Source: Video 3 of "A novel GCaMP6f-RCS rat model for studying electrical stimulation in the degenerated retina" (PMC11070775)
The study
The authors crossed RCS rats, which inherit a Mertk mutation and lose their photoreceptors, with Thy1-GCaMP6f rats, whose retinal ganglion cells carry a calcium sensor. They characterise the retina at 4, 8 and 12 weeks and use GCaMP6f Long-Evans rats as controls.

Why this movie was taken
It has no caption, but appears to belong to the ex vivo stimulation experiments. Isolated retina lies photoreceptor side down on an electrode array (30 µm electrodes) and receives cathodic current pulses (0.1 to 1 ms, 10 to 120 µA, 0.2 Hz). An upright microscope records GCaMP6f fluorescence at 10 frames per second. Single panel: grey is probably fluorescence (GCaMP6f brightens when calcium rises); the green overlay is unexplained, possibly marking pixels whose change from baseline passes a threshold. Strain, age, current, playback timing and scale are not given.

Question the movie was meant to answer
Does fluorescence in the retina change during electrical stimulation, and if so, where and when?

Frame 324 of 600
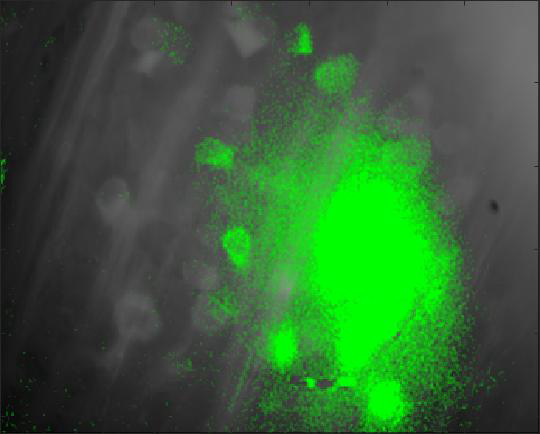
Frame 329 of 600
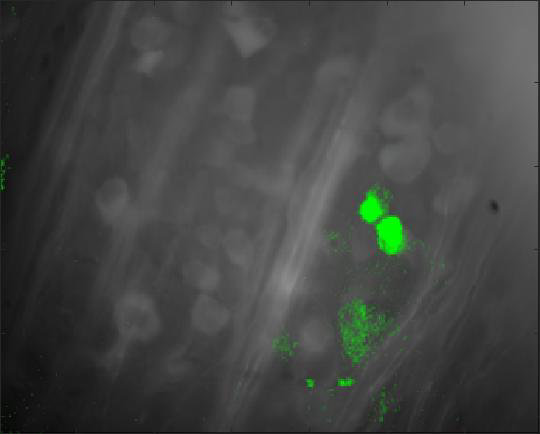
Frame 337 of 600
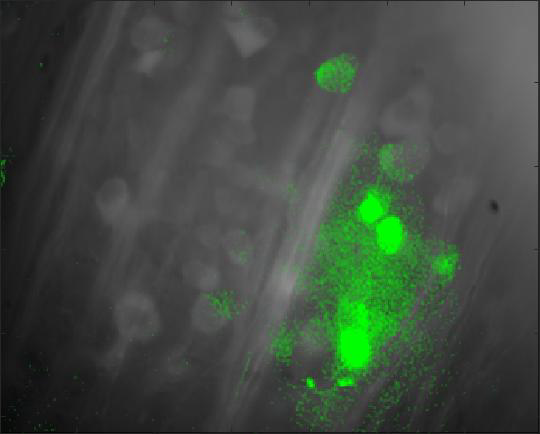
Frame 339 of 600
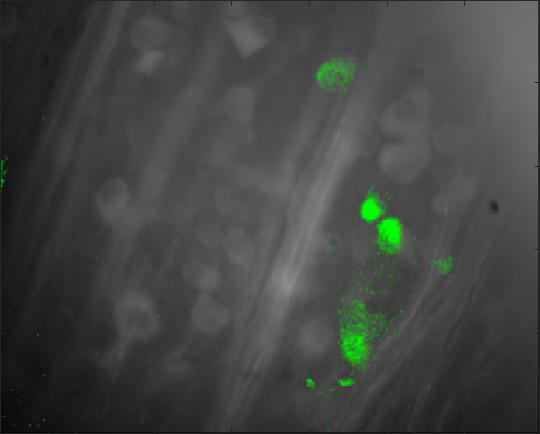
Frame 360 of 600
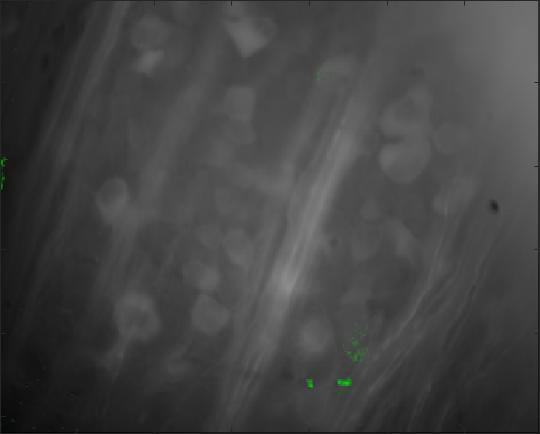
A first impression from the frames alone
Grouped calcium bursts without a label follow the strong seventh pulse, although the retina was quiet between earlier pulses. Seen: frames 226-267 and 288-318 are almost silent, but at frame 337, about 1.9 s after the seventh label, many cells fire together without a label; the notes describe further bursts up to about frame 358 with changing footprints. The summary reports more after later pulses. Inference: strong stimulation may trigger an afterdischarge or shift the network into a bursting state, rather than unmask ongoing rhythm. Grouped bursting in degenerated retina is established, but the strain here is not stated.

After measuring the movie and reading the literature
Grouped retinal bursts follow some electrical pulses
After two of twelve electrical pulses, groups of nearby retinal cells flared together again for a few seconds with no marked pulse, but a nearly equally effective pulse did not do this and a sister recording shows such flares before any stimulation.

What cannot be tested comes first: there is no unstimulated baseline, stimulator log, drug or stated strain, so cause and mechanism remain inference.

The bursts themselves are seen. After the seventh label the retina lights up over a large oval and the signal falls almost to baseline in about 1.3 s, except in two bright core cells. It then flares at frames 334, 337 and 344 with no label, involving 7, 3 and 8 of 13 soma regions; the flares at 353 and 357-358 are almost a single lower site. The top and right-edge somata, well apart, rise together at 334, while left-side cells that answered the pulse stay dark. Each burst lies inside the pulse-7 footprint and covers at most 19% of it. Flicker or a repeated electrode pulse would hardly do that. The practically static grey layer cannot test motion.

The reader's claim of earlier quiet needs trimming. Weak events occur before the first pulse and at frames 44-58. From about 120 to 318 there is little unlabelled activity.

Is it an afterdischarge of strong pulses? Partly supported. Dense clusters follow 2 of 12 pulses, 7 and 10, both among the four largest responses. Late activity correlates with response size (Spearman 0.68, p=0.014), but the twelve pulses are not independent, and two random windows would both land in the top four with probability 0.09. Pulse 4, second largest, has no late grouped burst. Pulse 12 has late single-site events whereas the similar pulse 5 has none. Current level or recent history may matter: responses shrink within each triplet, as the three-pulse steps in figure 7 would allow.

The sister movies do not repeat it, 0 of 2. Video 1 has large responses and no dense late bursts. Video 2 has large grouped events before any pulse and around early pulses, and few after strong ones. Such preparations can therefore burst without stimulation.

The paper's text does not discuss this; figure 7D plots unlabelled transients between pulses, and 7A shows double peaks in a control. The nearest known result is rd10 mouse retina, where a pulse synchronises and strengthens spontaneous oscillations for seconds. RCS rats are reported to burst sporadically and briefly near 2 Hz. What remains new is an optical case in one rat retina. I give recruitment of spontaneous-capable activity by some pulses about 50%, and chance coincidence with waxing bursts about 30%.

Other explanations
1. Waxing and waning spontaneous bursting that coincides with pulses by chance: about 30%. For: weak events early in this movie, grouped events in Video 2 before any stimulus, intermittent bursts in RCS retina; placement of the two clusters is not significant by simple counting (0.05-0.15). Against: about 20 s with little unlabelled activity, then clusters after pulses 7 and 10.
2. Slow drift to hyperexcitability (excitation light, cumulative charge, stress): about 14%. For: both clusters are in the second half (chance 0.23). Against: quiet after pulses 8 and 9; Video 2 shows the reverse order.
3. Unlabelled extra pulses: about 4%. For: no log. Against: irregular 3, 7, 9, 5-frame gaps and changing footprints.
4. Motion, flicker or display threshold: about 2%. For: the grey layer is practically static so motion cannot be tested, and green saturates. Against: soma-shaped regional signals, silent left side, fast rise and decay; pulse responses smaller than the bursts are visible at pulses 8 and 9.

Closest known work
Nearest: PMC9676928 (opened), rd10 mouse: a subretinal pulse synchronises spontaneous oscillations, which are stronger for several seconds; not seen in wild type. Same idea. Left as new: optical view in rat of multi-cell bursts restarting after a locally quiet period, in one retina of unknown strain.
PMC12112346 (opened): RCS rat, sporadic bursts at 3 months, brief ~2 Hz oscillations later, none in wild-type rat; not described as pulse-triggered. Gaps here correspond to about 1-3 Hz.
PMC4709854 and PMC9114441 (opened): rhythmic multi-peak evoked responses in degenerated retina, within about 1 s.
PMC5653866 (opened): 10-20 Hz damped oscillation after a pulse in rabbit, several hundred ms; faster and shorter.
PMC4143350 (opened): rhythmic firing in light-bleached healthy mouse retina, so bursting does not prove degeneration.
PMC3812233 (abstract only): propagating events in adult mouse retina deprived of inhibition.

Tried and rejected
Pure display noise: burst signals exceed visible responses at pulses 8-9. Response size as the sole rule: broken by pulse 4, and by 12 versus 5, although a rank correlation exists. A general effect of strong pulses: 0 of 2 sister movies. All listed events being grouped: 353 and 357-358 involve 1-2 regions. Motion test on the grey layer: uninformative. Assigning the movie to a figure 7 panel: not convincing. Flickering specks near x 312, y 381 were not counted as cells. First analysis run failed for memory and was redone.

